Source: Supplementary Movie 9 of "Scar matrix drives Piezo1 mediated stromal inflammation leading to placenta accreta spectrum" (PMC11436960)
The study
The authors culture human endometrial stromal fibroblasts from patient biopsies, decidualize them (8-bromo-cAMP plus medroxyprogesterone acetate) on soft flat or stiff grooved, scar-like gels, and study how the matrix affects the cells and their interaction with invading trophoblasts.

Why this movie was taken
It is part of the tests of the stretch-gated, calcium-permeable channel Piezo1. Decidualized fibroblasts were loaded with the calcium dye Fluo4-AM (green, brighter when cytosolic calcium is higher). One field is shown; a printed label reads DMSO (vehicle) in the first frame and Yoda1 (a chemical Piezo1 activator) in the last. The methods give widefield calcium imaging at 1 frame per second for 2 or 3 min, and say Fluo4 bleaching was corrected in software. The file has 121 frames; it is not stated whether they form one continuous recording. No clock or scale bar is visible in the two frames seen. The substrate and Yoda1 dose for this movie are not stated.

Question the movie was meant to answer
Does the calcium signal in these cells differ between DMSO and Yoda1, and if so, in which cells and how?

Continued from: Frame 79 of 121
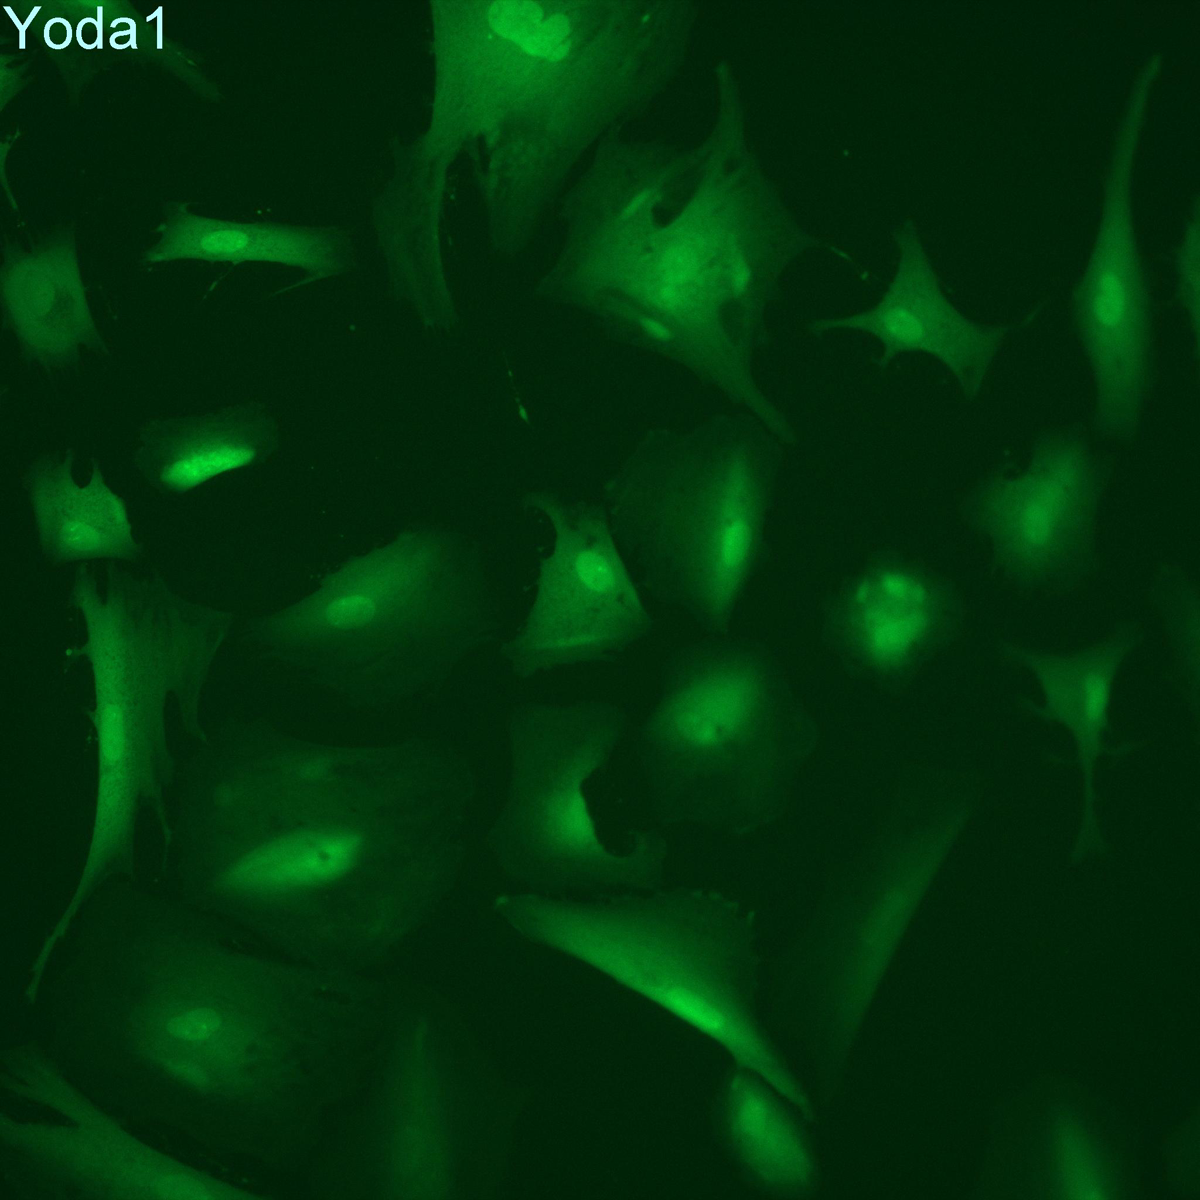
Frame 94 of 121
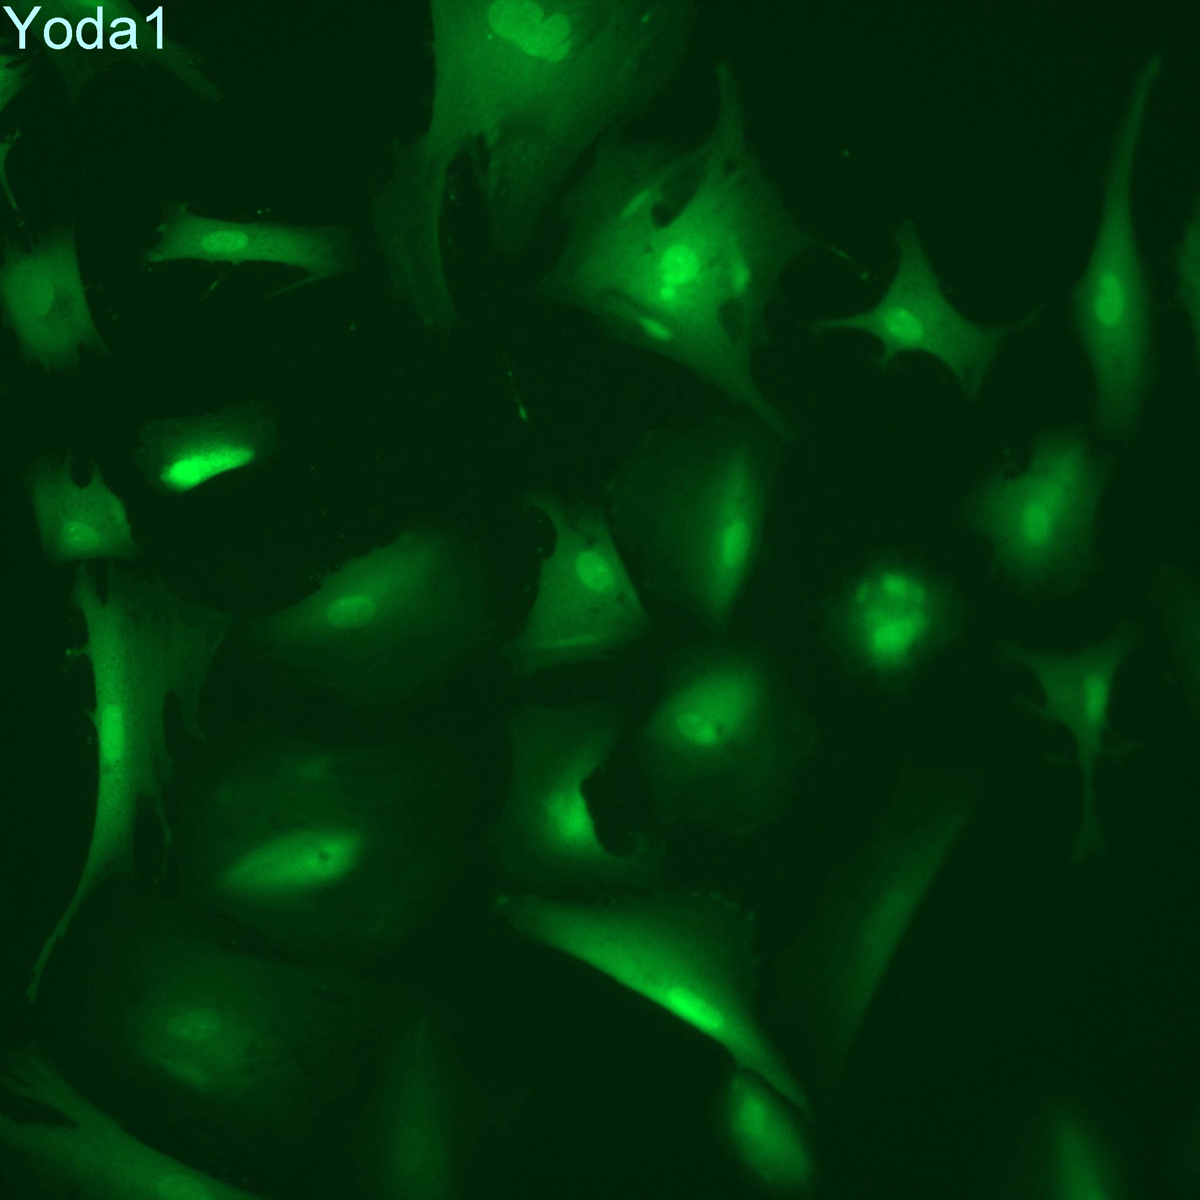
The response to Yoda1 reaches its peak in most cells, and the early responders begin to slip back. No new cell is recruited; the late ones are finishing rises already under way. The large stellate cell climbs smoothly, without a sudden step, until about frame 89, its nucleus and nearby perinuclear spots becoming conspicuous. The compact cell is the steeper of the two: most of its fourfold rise is packed into frames 75-81, and then it flattens, with part of it too bright for the recording to follow. The broad vehicle-phase riser starts its delayed climb, gaining about a fifth.

The top-margin, half-moon, triangular and bar-shaped cells lose 5-10%. The square cell next to the compact cell and the broad cell low in the field peak and then fall by about a fifth from their maxima, more than residual bleaching should cause while other cells rise. Pumping into the ER and out of the cell, or Piezo1 inactivation, probably now outpaces entry in them.

A steep late rise could reflect store release or store-operated entry added to Piezo1 entry. In related endometrial stromal stem cells, Yoda1 gave no rise in calcium-free solution, but store-operated entry contributed to the response [PMC8998223], so entry is the better guess here too.

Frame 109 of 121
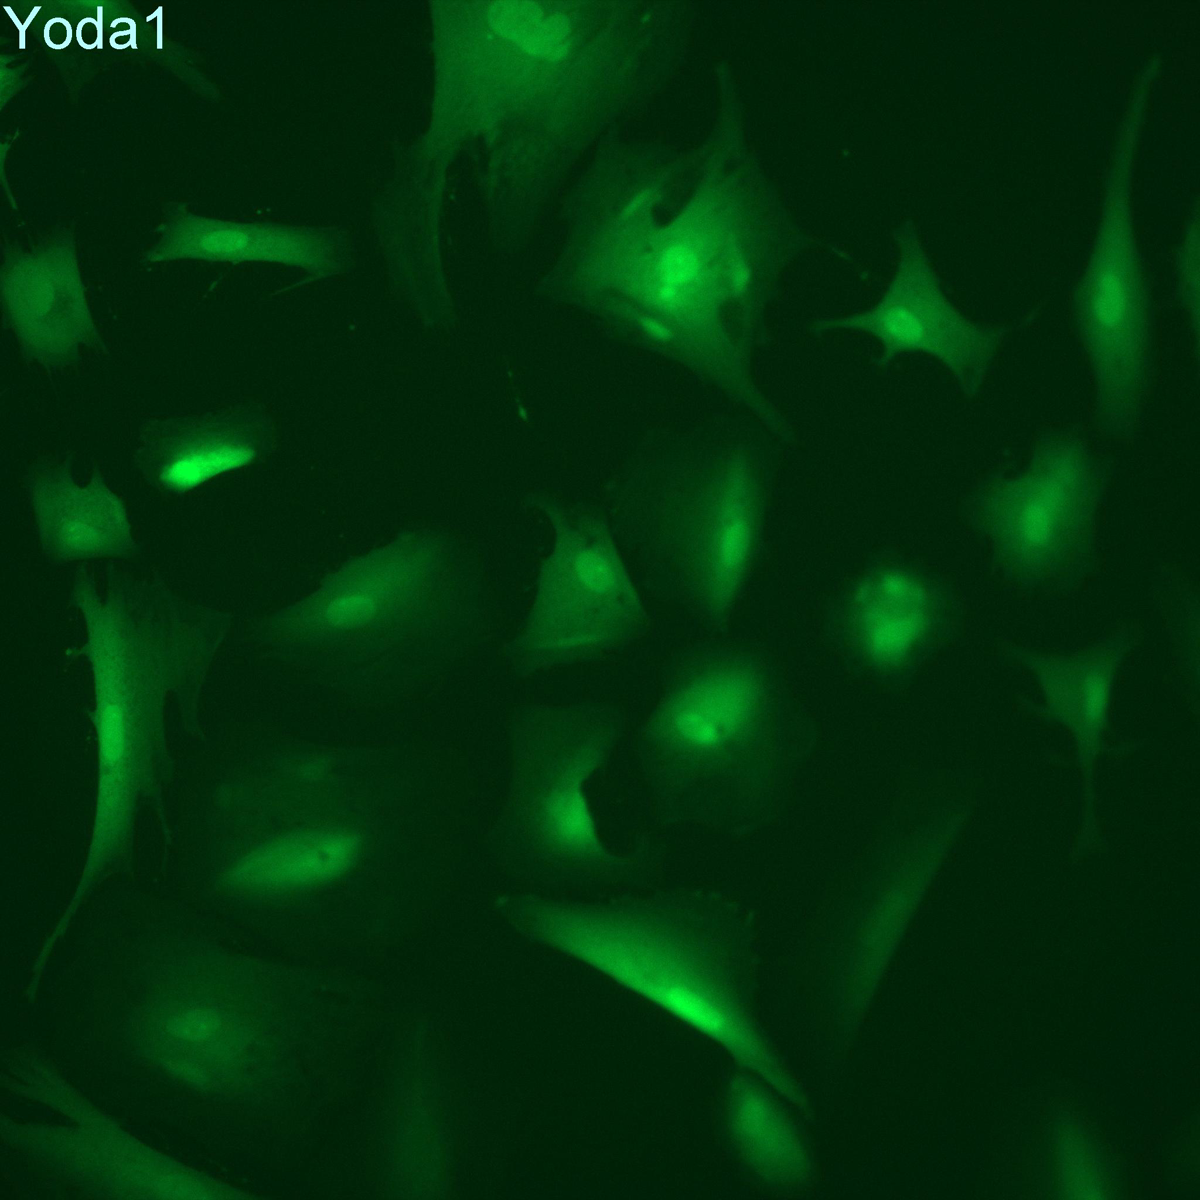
Calcium stays well above baseline under Yoda1, but the cells no longer move together. Most drift down by a few percent: the triangular, half-moon, bar-shaped and large stellate cells lose about 3-8%, and the round cell about 13%. The square cell next to the compact cell reaches a low near frame 100, about a third below its peak, and then partly recovers. The oval cell makes a second rise of about 15%, cresting near frame 108, and the broad vehicle-phase riser crests near frame 99 before easing. The small stellate cell is still creeping up. No wave passes between neighbours.

Slow dips and second rises in single cells are not bleaching, and suggest that stores refill and release, or that entry and pumping swing around a raised balance. A signal held this long is easier to explain by continuing entry than by a single release from stores. Yoda1 is known to slow Piezo1 inactivation [PMC4456433], which would suit this, though store-operated channels could also sustain it. The cells largely keep their outlines, so the raised calcium has not driven obvious contraction over these 15 frames.

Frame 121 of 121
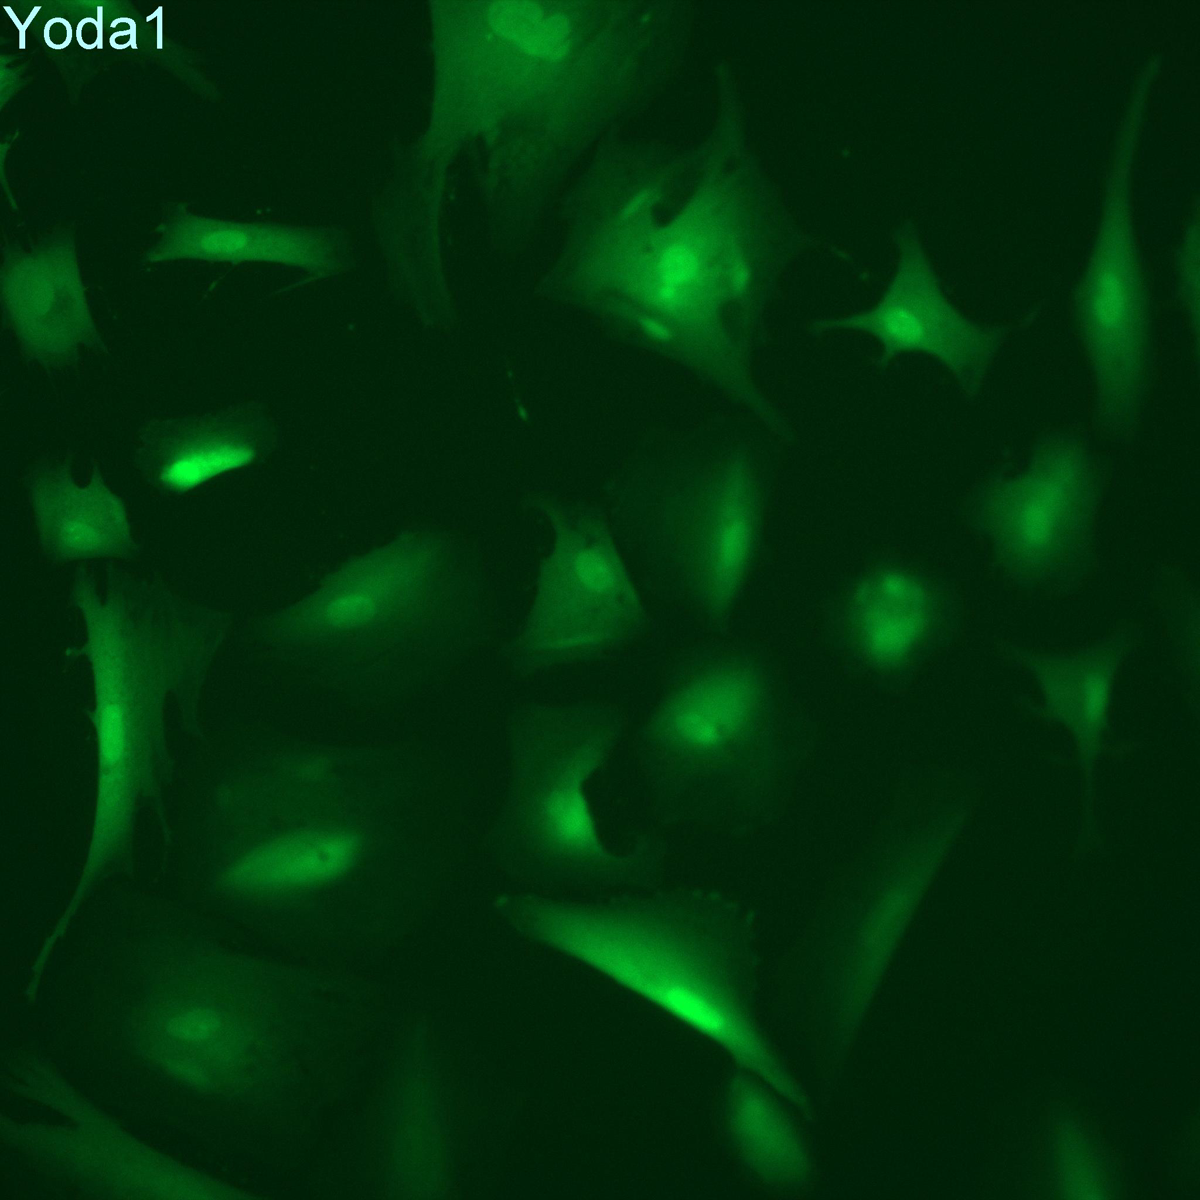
Most cells end the movie with calcium still raised under Yoda1, though not on a flat plateau. The triangular, half-moon, large stellate and round cells sink by about 6-12% over these frames, and the oval cell gives back its second rise. Against that drift, the long fan-shaped cell climbs to its highest level, brightest at its nucleus, and the faint, long cell beside the oval cell regains about 15%. Such late rises while neighbours fall point to renewed calcium signals in single cells, not focus or bleaching. No wave crosses between neighbours.

Nearly every cell still keeps more than half of its peak gain some 40 frames after the main rise; the broad vehicle-phase riser is the exception, back near its level before Yoda1. This favours continuing entry balanced by pumping, through Piezo1, store-operated channels or both. Taken together, vehicle allowed slow rises in a few cells, whereas Yoda1 was followed within seconds by rises in all measurable cells, of different speed and size. That fits functional Piezo1 whose abundance, membrane tension or coupling to stores probably varies between cells. Without Piezo1 block or calcium-free medium, though, this movie cannot assign the entry to that channel.

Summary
Decidualized stromal fibroblasts keep cytosolic calcium low by pumping it out of the cell and into the ER. Opening Piezo1 lets calcium in, and stores or store-operated channels may add to the rise. Under DMSO (frames 1-69, roughly 69 s if the stated 1 frame per second applies), most cells stayed near baseline, but a few were active. The compact cell declined by about half to a stable level. The tall spindle cell rose by a third to about frame 29 and returned. The oblique spindle cell and the broad cell above the round one then more than doubled their signal from about frames 40-60, and the broad lower cell and the small triangular cell were still rising at frame 69. A bump blurred and shifted the field at frames 34-36 without an immediate response.

At frame 70 the label changes, the background lightens and the punctate cell is gone. From frame 71 the top-margin, bar-shaped, central triangular and half-moon cells rise first, and nearly all others reach half of their gain by 78. Later, cells drift slowly down or make individual dips and second rises, staying raised to frame 121 without visible waves or obvious contraction.

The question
Largely answered for this field. Calcium signal does differ: under vehicle five cells made slow rises over tens of frames, whereas after Yoda1 all 23 measured cells rose, 22 of them reaching half of their gain at frames 72-78, to about 1.5-5 times their frame 70 signal. The largest fold gains are in the bar-shaped, fan-shaped, top-margin, triangular, long process-bearing and compact cells. The four cells already raised by vehicle gain least, and the broad cell above the round one barely responds before frame 79. Most cells keep 55-100% of their peak gain to the end.

Frame 70 is a fair baseline, because most cells matched their previous signal above the lighter background, but the brightest parts of the compact and fan-shaped cells are too bright for the recording, so their gains are understated. There is one field, and vehicle and drug come in sequence. Without Piezo1 loss or calcium-free medium, the channel is not identified, and flow during addition remains possible, although no response front crosses the field.

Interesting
1. The four cells that were already raised gained least from Yoda1, whereas the tall spindle cell, which had risen and recovered, roughly doubled. Standing calcium, rather than past activity, may limit the response by inactivating channels, depleting stores or leaving little dye range. Confidence is low to moderate, as few cells are involved and a high starting level lowers fold change by itself. Ratiometric imaging with longer baselines and a final ionomycin step would test this.

2. Vehicle does not mean silence. In another DMSO recording of this study, single cells made transients that rose in roughly ten seconds and faded over a few tens of seconds, so the slow rises here are probably of the same family, although two followed a bump to the dish. Confidence is moderate that they are calcium rises and low for the cause. Repeating vehicle addition with and without flow, with Piezo1 knockdown, would test whether traction or disturbance drives them.

3. Neighbours responded at different times without a wave, with thin processes often first. Cells may differ in Piezo1 abundance, tension or decidualization. In related endometrial stromal stem cells, Yoda1 needed external calcium, and store-operated entry contributed [PMC8998223], which could also underlie the late second rises here. Confidence is moderate for the timing and low for the cause. Staining the same cells for Piezo1 and prolactin, with traction measurements, store-operated channel block and calcium-free medium, would test it.

